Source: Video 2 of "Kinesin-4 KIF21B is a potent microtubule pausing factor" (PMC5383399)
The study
The authors purify human KIF21B from HEK293T cells and use cell-free assays to test how the motor and its separate domains act on dynamic microtubules.

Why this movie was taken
It shows individual microtubules with a low dose of the full-length motor. There are no cells. Microtubules grow from GMPCPP-stabilised, rhodamine-labelled seeds fixed to a glass coverslip and are filmed by TIRF microscopy at 30°C. The mix holds 15 µM tubulin, 0.5 µM rhodamine-tubulin, 20 nM mCherry-EB3 (a protein that marks growing microtubule ends) and 0.5 nM full-length KIF21B-GFP. Green is KIF21B-GFP; red is tubulin and EB3 together; overlap looks yellow. Two separate recordings are stacked, top and bottom; in the top panel the upper microtubule is the one of interest. Frames are 1.2 s apart (100 ms exposure); the printed clock runs from 0.0 to 154.8 s. Scale bar 2 µm.

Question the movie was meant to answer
How do the end and shape of a microtubule behave over time when KIF21B is present on it?

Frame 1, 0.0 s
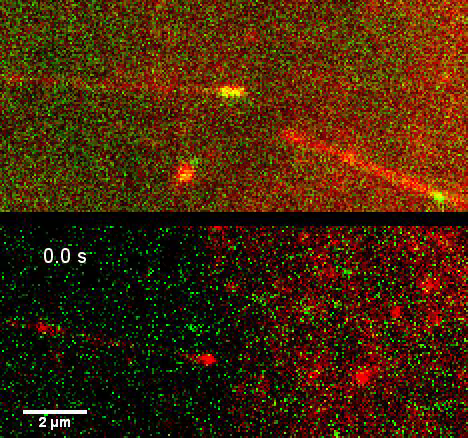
Each microtubule here is a polymer extending from a stabilised seed by adding GTP-tubulin at its end. EB3 binds the young, not yet fully hydrolysed lattice just behind that end, so a compact EB3 patch reports a growing cap. If the cap is lost, the GDP lattice behind it normally depolymerises rapidly (catastrophe). KIF21B, a kinesin-4, is known from other work to walk toward plus ends. With only purified parts present and the motor at 0.5 nM, the experiment can ask what a few motors do to growth, pausing, catastrophe and filament shape.

At the start, the two recordings show different states. In the top one, the upper microtubule's dim, sparsely labelled lattice ends in a patch where KIF21B-GFP coincides with the tubulin/EB3 signal, so motor already occupies the tip, probably a plus end. A brighter microtubule below, perhaps including seed, carries a separate KIF21B spot along its length. In the bottom recording, a faint lattice ends in a compact, probably EB3-rich patch with no clear KIF21B above the scattered background, consistent with a tip growing without detectable motor. EB3 and tubulin share a channel, and one frame cannot show whether either end is growing or paused.

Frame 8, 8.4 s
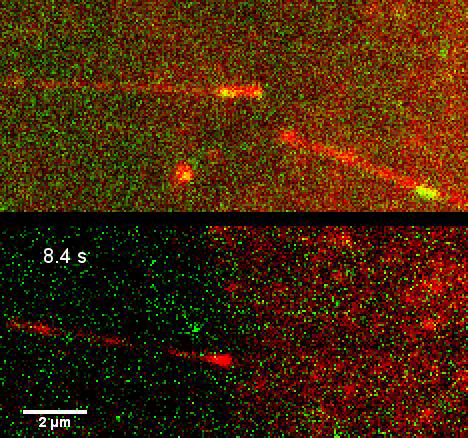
Both main microtubules are growing, and on the upper one most KIF21B is left behind while a smaller part goes forward with the tip. Each tip advances about 0.5 µm in 8.4 s, roughly 3.5–4 µm/min. This rate and the persistent EB3-rich patch fit plus ends still adding GTP-tubulin and keeping their caps. The bottom end still shows no clear motor.

On the upper microtubule, the strong KIF21B-GFP cluster stays where it began and drops sharply in brightness after 2.4 s. From about 2.4 s a weaker KIF21B signal moves ahead of it, staying within about 0.2 µm of the growing end to 8.4 s. So a few motors probably left the cluster and kept pace with the end, while the rest are paused or bound in a non-stepping state. Motor at the tip has therefore not blocked growth, and the cluster is not simply one immobile unit, though exchange with motor from solution is also possible.

The KIF21B on the brighter microtubule fluctuates in intensity and position without a clear processive run.

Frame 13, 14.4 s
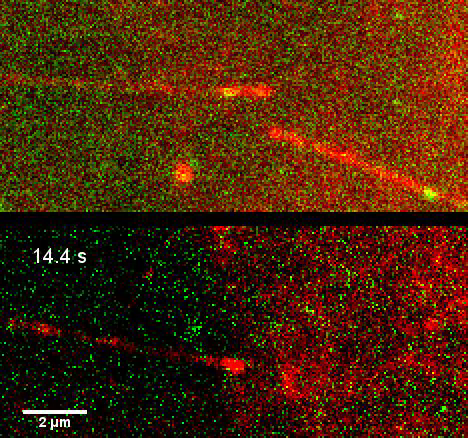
All three visible ends keep growing. The upper tip adds about 0.3 µm (roughly 3 µm/min) and the motor-free bottom tip about 0.4 µm (4 µm/min). The difference is too small over 6 s to attribute to the motor. Both tips keep their EB3-rich signal, so the caps probably remain intact. The brighter microtubule's end also extends, by about 0.3 µm, toward the upper filament; its polarity is unproven.

On the upper microtubule, the weak forward KIF21B stops following the end. It stays at one lattice site from 8.4 to 14.4 s, so the tip, which it almost touched, is about 0.4 µm ahead by 14.4 s. The motor has probably switched from stepping to a paused, tightly bound state, and the end simply grows past it. The larger cluster further back keeps its place and fluctuates without a steady decline, so bleaching alone does not describe it.

On the brighter microtubule, KIF21B disappears at 9.6–10.8 s, then reappears at 12.0 s a little further from the growing end, probably as a newly bound motor. By 14.4 s it has shifted about 0.2–0.3 µm toward that end, perhaps the start of a plus-end-directed run, though three frames cannot establish it.

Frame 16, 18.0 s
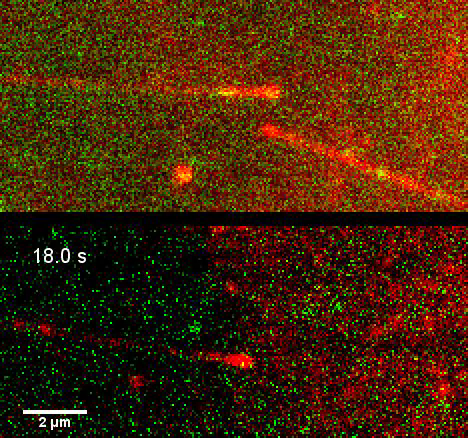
A KIF21B motor now makes a clear directional run along the brighter microtubule, confirming the movement suspected in the last note. Its spot covers about 1.6 µm in 3.6 s (roughly 0.45 µm/s), with a forward displacement in each successive frame. Because the motor is a plus-end-directed kinesin, the growing end it approaches is probably the plus end. A second spot behind it at 16.8 s lasts too briefly to interpret.

On the upper microtubule, the forward KIF21B moves again: it leaves its resting site after 14.4 s and by 16.8 s sits about 0.4 µm further on, within 0.2 µm of the tip. The old forward site is then empty, so a paused motor probably resumed stepping and caught the end, though loss of one motor and binding of another would look alike. The rear cluster stays behind and brightens before dimming again, so motors may exchange there.

All three ends keep growing at about 4–5 µm/min with EB3-rich tips, so this renewed tip contact has not yet visibly slowed growth.

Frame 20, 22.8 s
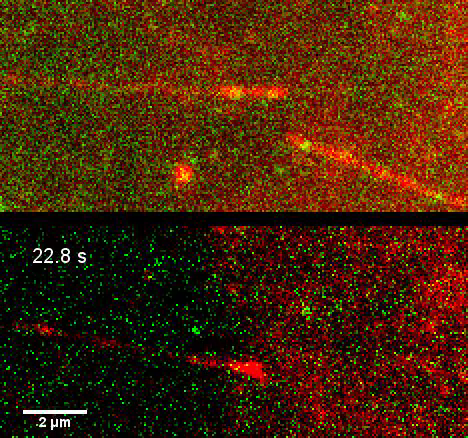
The brighter microtubule undergoes catastrophe. Its end stalls until about 20.4 s, loses its EB3-rich patch at 21.6 s, and has lost roughly 0.9 µm of polymer by 22.8 s. That retreat, at around 20 µm/min or more, fits rapid depolymerisation after cap loss. The walking KIF21B did not trigger this by arriving at the tip: it keeps a steady 0.5 µm/s and is still almost 2 µm away when EB3 fades. The shrinking end then approaches the motor to within about 0.6 µm. Undetected, unlabelled motors or a spontaneous catastrophe remain possible.

The upper microtubule keeps its EB3/tubulin-rich tip but advances only about 0.2 µm (2–3 µm/min), slower than before. Its forward KIF21B has paused again at the site it reached at 16.8 s, so the end is about 0.4 µm ahead of it by 22.8 s. Growth slowed after the motor came close, but stays slow as the gap widens, so the link to the motor is uncertain. The rear cluster's signal shifts forward about 0.3 µm, through slow stepping or exchange.

The bottom end, without clear tip motor, still grows at about 4–5 µm/min. Its EB3-rich tip now looks bent, possibly just thermal fluctuation.

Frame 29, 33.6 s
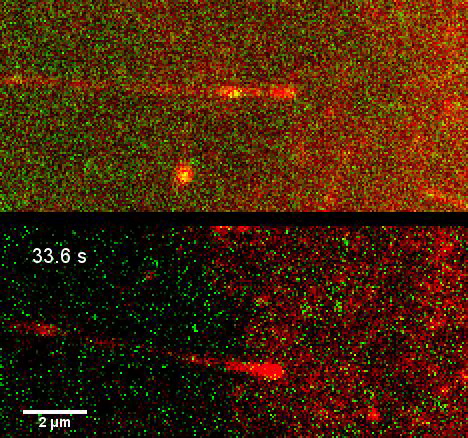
The catastrophe runs on without rescue. The brighter microtubule loses about 4.5 µm in 10.8 s, a fairly steady 25 µm/min, as expected for exposed GDP lattice peeling apart. The KIF21B that was walking toward its end is gone by 24.0 s, as the shrinking end closes in, and was probably released with the lost lattice, though independent detachment or bleaching is possible. A second motor stays nearly fixed further back until 30.0 s, then fades while the end is still over 1 µm away. By 33.6 s the end has come to within about 0.5 µm of that site, without obvious slowing so far.

The upper microtubule slows clearly: it adds only about 0.3 µm (1.5–2 µm/min). Its forward KIF21B rests at one site until 27.6 s, then advances about 0.7 µm in 3.6 s and reaches the extreme tip at 31.2 s. Growth was already falling before this arrival and is slower still, near 1–1.5 µm/min, around it. EB3-rich signal persists, which suggests motor-linked slowing rather than catastrophe. The rear KIF21B cluster stays put.

The bottom microtubule, without clear tip motor, grows at about 3.5 µm/min, and its tip straightens, supporting thermal bending earlier.

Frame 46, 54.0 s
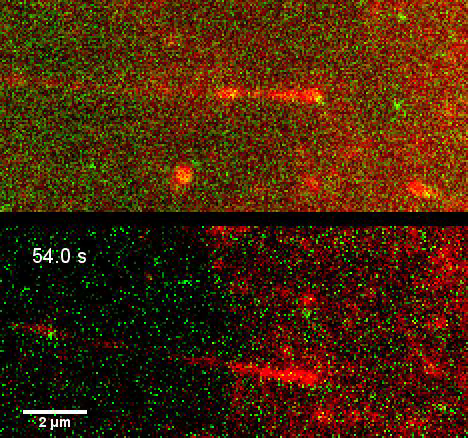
The brighter microtubule's catastrophe stops where KIF21B binds. At 34.8 s strong KIF21B-GFP reappears at its long-used site, and the shrinking end, which was losing about 25 µm/min, halts there. The end stays almost still, with motor on it, until about 43–45 s. KIF21B then fades, EB3/tubulin-rich signal returns, and by 54.0 s the end has regrown about 0.5 µm. This looks like a motor-associated arrest, pause and rescue; a stable seed or lattice island at the same place could also have stopped shrinkage.

On the upper microtubule, KIF21B moves with the end in steps instead of tracking it smoothly. It rests at one site from 31.2 to 45.6 s while growth crawls at about 1.2 µm/min until 39.6 s. The end then speeds up to about 3.7 µm/min and pulls roughly 0.5 µm ahead. At 46.8 s the motor jumps to the tip, and by 54.0 s it has shifted once more, with growth back near 2.8 µm/min. A resident motor that alternates pausing and walking would explain this, and growth is slowest when it is closest to the end, though repeated arrivals are possible. The motor-free bottom tip grows steadily at about 3.3 µm/min.

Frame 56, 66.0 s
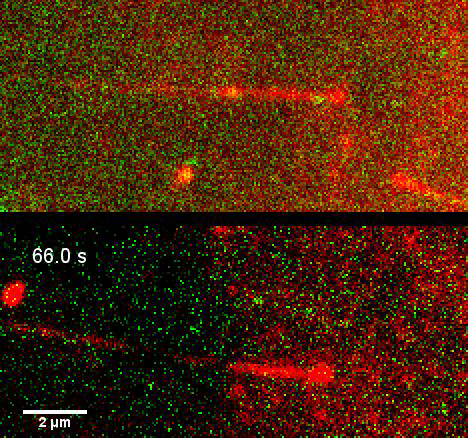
The upper microtubule's tip outgrows its KIF21B again. The motor stops at about the site it had reached by 54.0 s and stays there, so it lies roughly 0.9 µm behind the end by 66.0 s. The tip adds about 0.8 µm in all, quickly at first (near 5 µm/min until 60 s), then at about 2–2.5 µm/min. The burst as the end leaves the motor fits release of a mild restraint, but the later slowing, with the motor even further away, shows growth also varies by itself. The lagging motor should have caught this tip within seconds if walking at 0.5 µm/s, so it is probably paused, or motors are exchanging there.

The same filament's opposite, probably minus, end now undergoes catastrophe. From about 62–64 s its dim lattice disappears progressively from the far end, about 1.5–2 µm being lost by 66.0 s, or tens of µm/min. No KIF21B is seen on the failing end. The two ends of one polymer thus behave independently, one growing while the other shrinks.

The brighter microtubule regrows by about 0.5 µm, leaving its KIF21B site behind. The motor-free bottom tip slows to about 2 µm/min.

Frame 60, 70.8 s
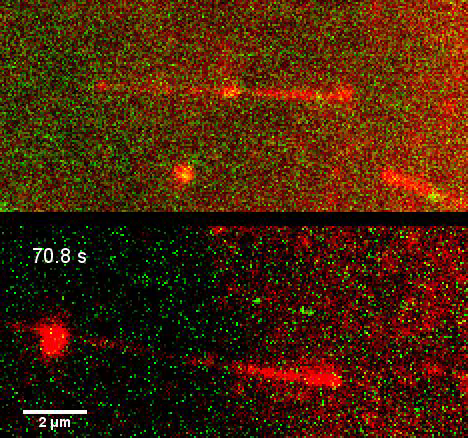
The upper microtubule's opposite, probably minus, end finishes its catastrophe and is rescued. About another 1 µm of dim lattice is gone by 68.4 s, giving a loss of roughly 30 µm/min and at least 2.5–3 µm in total. The end then stops, and by 69.6–70.8 s an EB3/tubulin-rich patch appears on it, so assembly has probably restarted. No KIF21B is resolved there, so this rescue needs no visible motor; the end may have met stable lattice or a seed.

The same filament's plus end slows although it has left its KIF21B behind. It adds only about 0.2 µm in 4.8 s (2–2.5 µm/min), with no resolved motor at the extreme end, which weakens the idea that losing end contact alone speeds growth. The lagging KIF21B stays at one lattice site, fluctuating, as a paused or non-stepping motor would.

The brighter microtubule keeps regrowing, by about 0.3 µm. KIF21B flickers at its old site, seen at 68.4 s, not at 69.6 s, and again at 70.8 s, suggesting rebinding or intermittent detection.

The bottom tip grows at about 3 µm/min. A large tubulin/EB3-channel particle jumps erratically and overlaps its rear lattice, probably a diffusing aggregate.

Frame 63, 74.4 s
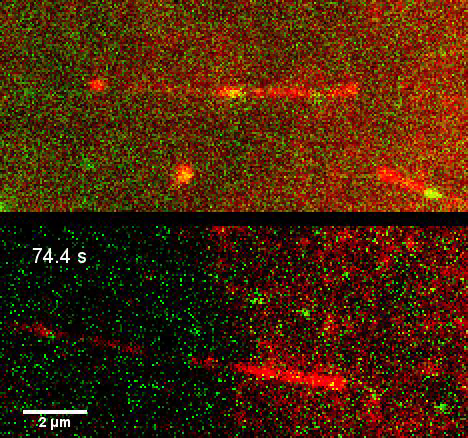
The upper microtubule keeps growing slowly at its plus end (about 2.5 µm/min), and its free end now bends. By 73.2–74.4 s the last part of the filament angles to one side by roughly 9°. The turn lies about 0.4–0.5 µm beyond the lagging KIF21B, in lattice that grew after the motor stopped. The motor might hold the filament to the glass just behind the turn or locally alter the lattice, but thermal swinging of an untethered tip would look much the same, and the motor-free bottom tip bent earlier too. The bend is clear only at the end, so whether it persists will matter. At the opposite end the EB3/tubulin-rich patch brightens strongly and starts to lengthen, so regrowth after that end's catastrophe is under way.

On the brighter microtubule, KIF21B is undetected at 73.2 s and returns much brighter at 74.4 s near the same place. This supports rebinding or a new arrival over one continuously bound motor. Its end meanwhile extends about 0.2 µm.

The bottom tip grows at about 2–3 µm/min, so similarly slow growth occurs without visible tip motor. The large particle has left by 72.0 s, exposing intact lattice and supporting a diffusing aggregate.

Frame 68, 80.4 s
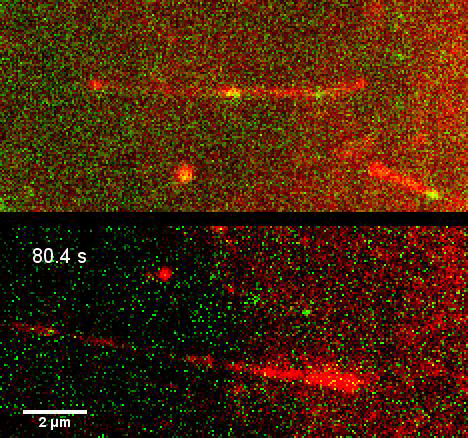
The bend in the upper microtubule persists and grows. Throughout the interval the outer segment angles to the same side, increasing from about 11° to 15°, while the tip extends it by about 0.3 µm (3 µm/min). Its vertex keeps its place on the lattice, about 0.5 µm beyond the lagging KIF21B, which is still bound at its own fixed site. This weakens thermal swinging, which my last note said would look much the same: microtubules have millimetre-scale persistence lengths in other work, so a 1.5 µm free end should fluctuate by only a degree or two. More likely the lattice is curved or defective at the vertex, or the filament is held to the glass up to that point. KIF21B lies close enough to contribute to such an attachment, but not at the turn itself, so proximity cannot decide.

On the brighter microtubule, KIF21B is undetected at 78.0–79.2 s and returns to nearly the same site at 80.4 s, supporting repeated binding there, or intermittent detection. Its end grows about 0.3 µm.

The bottom tip speeds up to about 4.5 µm/min from 2–3, showing again how variable growth is without persistent tip motor.

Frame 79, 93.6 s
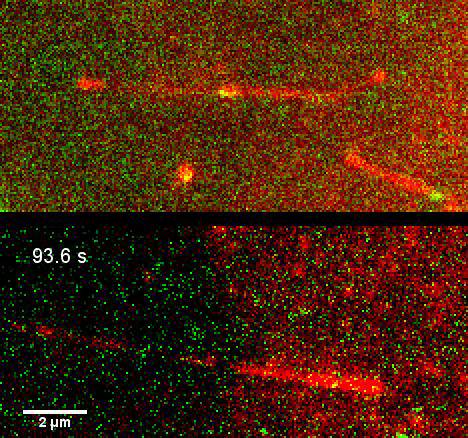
The bend in the upper microtubule sharpens while KIF21B stays bound behind it. The angle grows from about 15° to 22°, with the vertex still about 0.55 µm beyond the lagging motor. KIF21B dims somewhat at about 88.8–91.2 s but remains detectable at the same site, so one long-lived motor, or steady exchange, occupies it. The fixed distance between the two argues that the turn belongs to the lattice at the vertex or to where surface contact ends; a motor holding the filament just behind it could still help.

Bending does not stop assembly: the tip adds about 0.6 µm (3 µm/min), against 3–3.7 µm/min at the bottom tip. The upper microtubule's opposite end also extends, by about 0.35–0.4 µm (1.7 µm/min), consistent with slower minus-end growth.

On the bottom microtubule, a faint KIF21B spot starts to move from the rear toward the growing end at about 90 s and covers nearly 2 µm by 93.6 s, around 0.5 µm/s.

On the brighter microtubule, KIF21B comes and goes at one site until it returns strongly from 91.2 s, again favouring rebinding there, while its end grows about 0.7 µm. The persistent rear cluster on the upper filament also fluctuates without advancing.

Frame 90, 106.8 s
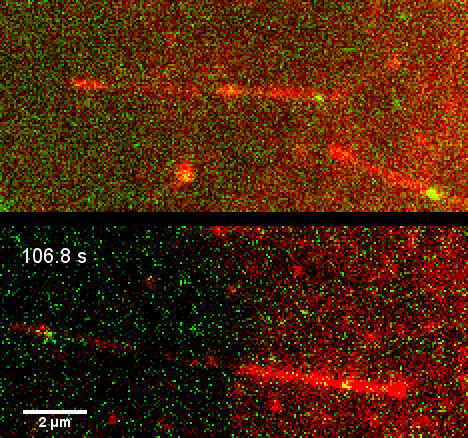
A KIF21B motor makes a long processive run along the bottom microtubule. The spot that set off at about 90 s keeps going, dim at first and clear from 98.4 s, and covers about 5.8 µm between 94.8 and 106.8 s. That is a steady 0.48 µm/s, matching the earlier run on the other filament. It heads for the growing end, confirming that end as plus, but is still about 2 µm short. The tip keeps growing at about 3–4 µm/min, so this filament may soon show what motor arrival does.

On the upper microtubule, KIF21B holds its lagging site throughout, as a paused or held motor would. The end's bend steepens to roughly 35°, still turning beyond that site. The tip moves outward by about 0.6 µm, but it and its connecting lattice look dimmer, perhaps because they lift out of the TIRF field.

On the brighter microtubule, KIF21B stays strong at its old site in almost every frame, unlike its flickering before, probably through added motors. They sit far behind the growing end, which adds about 0.5 µm.

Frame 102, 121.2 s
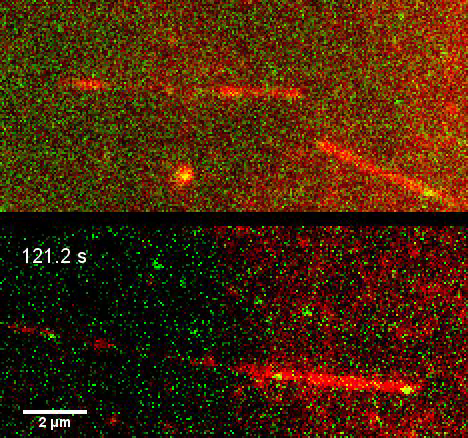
The KIF21B walking along the bottom microtubule reaches the plus end by 110.4 s, and growth there stalls. The motor covers its last stretch at about 0.5 µm/s, then stays at the tip instead of falling off. The end, previously adding 3–4 µm/min, makes no net progress from about 108–110 s until 120 s, and its bulky EB3-rich patch shrinks to little more than the motor-bearing tip. The last clear advance comes within two frames before arrival, too close to order. The polymer does not shorten, so this is a pause, probably because the motor hinders tubulin addition while stabilising the end. In T cells, too, most KIF21B motors reaching growing ends switch to a paused state there [PMC7817182]. Signal ahead of KIF21B at 121.2 s may mark renewed growth.

The upper microtubule undergoes catastrophe. Its bent tip is faint at 115.2 s and gone by 117.6 s, with KIF21B still bound behind the remaining lattice. The motor disappears at 118.8 s, just as the end reaches its site, probably released with its lattice. By 121.2 s more than 3 µm is lost. No visible motor occupied the failing tip.

The brighter microtubule still grows, by about 0.5 µm.

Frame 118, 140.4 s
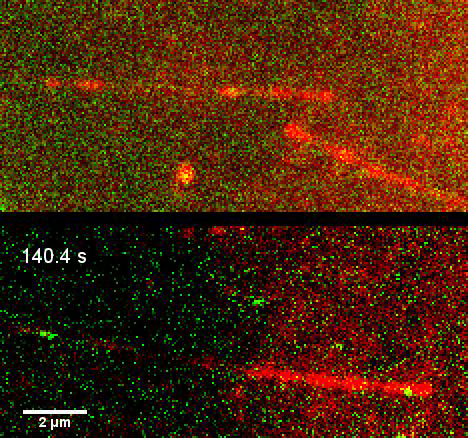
The bottom microtubule escapes its pause: growth resumes past KIF21B, which keeps its lattice site instead of following the end. The tip leads the motor by about 0.8 µm at 127.2 s and turns sharply beside it up to 130.8 s, with the outer segment straight again by 133.2–134.4 s. The motor may be holding a distorted or glass-bound site, since a rigid polymer should not flex this much thermally. The tip, about 1.1 µm ahead at 133.2 s, then loses 0.7 µm by 135.6 s, stops about 0.4 µm short of KIF21B and regains nearly 0.4 µm by 140.4 s. The nearby motor might have limited that loss.

The upper microtubule's catastrophe ends at about 122 s, and its end regrows more than 1 µm at nearly 4 µm/min. It is rescued about 1.6 µm beyond where the tip stood at 0.0 s, so on lattice assembled during the movie and not at the stabilised seed. No motor is visible there, though KIF21B had rested close to this site at 31.2–45.6 s. Its opposite end grows more slowly, about 1 µm/min, consistent with a minus end.

The brighter microtubule loses its KIF21B by 127.2 s yet keeps growing at about 3.4 µm/min.

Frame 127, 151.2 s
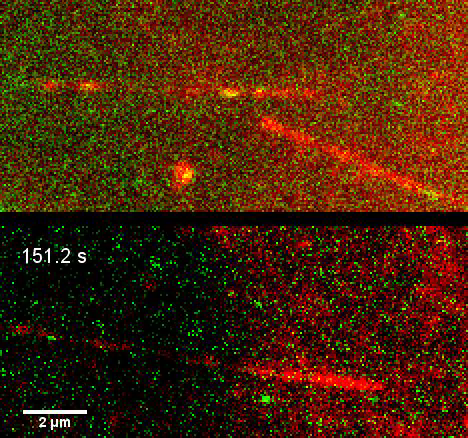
The bottom microtubule undergoes catastrophe as its KIF21B disappears. Until 147.6 s its end adds only about 0.25 µm (2 µm/min) while the motor holds its lattice site about 1 µm behind. KIF21B is still bound at 148.8 s, when the end has barely moved. At 150.0 s the motor is gone, although the end has lost only about 0.4 µm and the lattice still extends roughly 0.6 µm past the motor's site. So the shrinking end did not sweep this motor off; it detached or bleached first, or within the same frame as shrinkage began. By 151.2 s the end has lost another 1.3 µm and lies about 0.8 µm behind the old site. Loss of the motor might have removed a brake, but one coincidence cannot show that, and the motor was not at the tip.

The upper microtubule's end adds about 0.25 µm, then appears about 0.8 µm shorter by 151.2 s, probably a second catastrophe. No motor was resolved at that tip. A weak KIF21B spot sits about 0.9 µm ahead of the persistent rear cluster at 150.0 and 151.2 s, in the same place, so it is not walking.

The brighter microtubule grows steadily at about 4 µm/min without tip motor.

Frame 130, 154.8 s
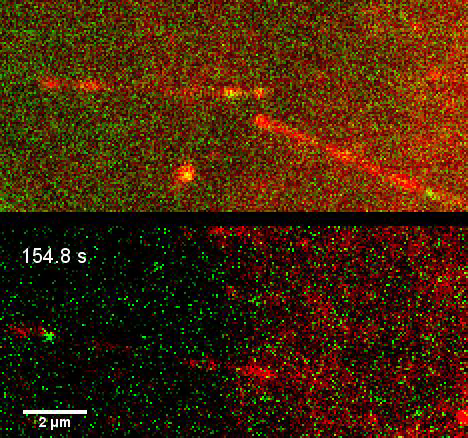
The bottom microtubule's catastrophe accelerates, and no visible KIF21B remains near the retreating end to oppose it. The filament loses about 3.4 µm in 3.6 s: roughly 0.5, then 1.0, then 2.0 µm per frame, or nearly 60 µm/min on average. Such variation may reflect uneven lattice stability or labelling that blurs the true end. KIF21B brightens at 154.8 s far back on this filament, at a site that has held motor on and off since about 98 s.

The upper microtubule keeps shrinking, supporting a second catastrophe. It loses about 1.5 µm, slowing from roughly 35 to 15 µm/min as the end nears the forward KIF21B spot. That spot flickers without moving. It might resist disassembly, or the end may be nearing more stable lattice; the movie ends before a stop is established.

The brighter microtubule grows at about 3 µm/min. Overall, KIF21B at an end coincided with a clear pause in growth on the bottom filament and with arrest of shrinkage on the brighter one, while motors behind ends did not reliably prevent growth or catastrophe.

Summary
Each microtubule grows by adding GTP-tubulin at its end, where EB3 binds the young cap, and shrinks rapidly when that cap fails. Against this cycle, KIF21B walked toward plus ends at about 0.5 µm/s (14.4–22.8 s on the brighter filament, about 90–110 s on the bottom one), then paused at tips or fixed lattice sites. The brighter filament underwent catastrophe at about 21 s, halted at a KIF21B site at 34.8 s, paused about 9 s and regrew to the end of the movie. On the upper filament, KIF21B advanced with the plus end in rests and jumps until about 52 s, then stayed behind. Its opposite end shrank at about 62–68 s and regrew. Its plus end bent from about 73 s, failed at about 115–117 s, was rescued at about 122 s and shrank again from about 150 s. The bottom tip paused at about 110–120 s after a motor arrived, escaped, and underwent catastrophe at 150 s.

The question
With KIF21B present, ends alternate between growth, slowing or pausing, catastrophe and rescue, and filaments sometimes bend near the motor. Two events link motor to end most clearly. Growth of the bottom tip, 3–4 µm/min before, stopped for about 10 s once a walker reached and stayed at it. The brighter filament's shrinkage, 25 µm/min, stopped where KIF21B reappeared. In the upper filament, growth fell to about 1.2 µm/min with the motor at the tip and rose to 3.7 as the end pulled ahead, so tip motor slowed growth more often than it stopped it. In T cells, KIF21B arrivals likewise often pause ends, followed by catastrophe or renewed growth [PMC7817182]. Bends appear at 73–115 s (upper) and up to about 131 s (bottom). Causation remains open: events are few, there is no motor-free control, growth varied without visible motor, and shared EB3/tubulin signal obscures cap size.

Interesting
1. KIF21B may stop shrinkage as well as growth. The brighter filament halted within a frame of strong KIF21B appearing and regrew as it faded, and a companion movie from this study shows a shrinking end stopping where it meets a walking motor. A seed or stable island at this site is the main alternative. Two rescues on the upper filament had no visible motor, so it is not required. Confidence is moderate. Spectrally distinct seeds, and rescue positions scored with and without motor, would test it.

2. KIF21B alternates walking with long rests, and one motor may limit its own effect: once it pauses a little behind the end, the tip grows past it. On the upper filament it rested at four successive sites, the last from about 52 to 117.6 s. A tail that grips the lattice could do this, as could defects or glass contact. Tail-deleted and motor-dead KIF21B, dwell times and photobleaching recovery would separate these.

3. Bends form just beyond resting motors. The upper bend stayed about 0.5 µm ahead of a motor that remained bound while the angle grew to about 35°. A motor fixing filament to glass, or a lattice fault laid down there, could hold it. I am moderately sure these are not thermal bends alone. Suspended filaments and stronger surface passivation would test this.

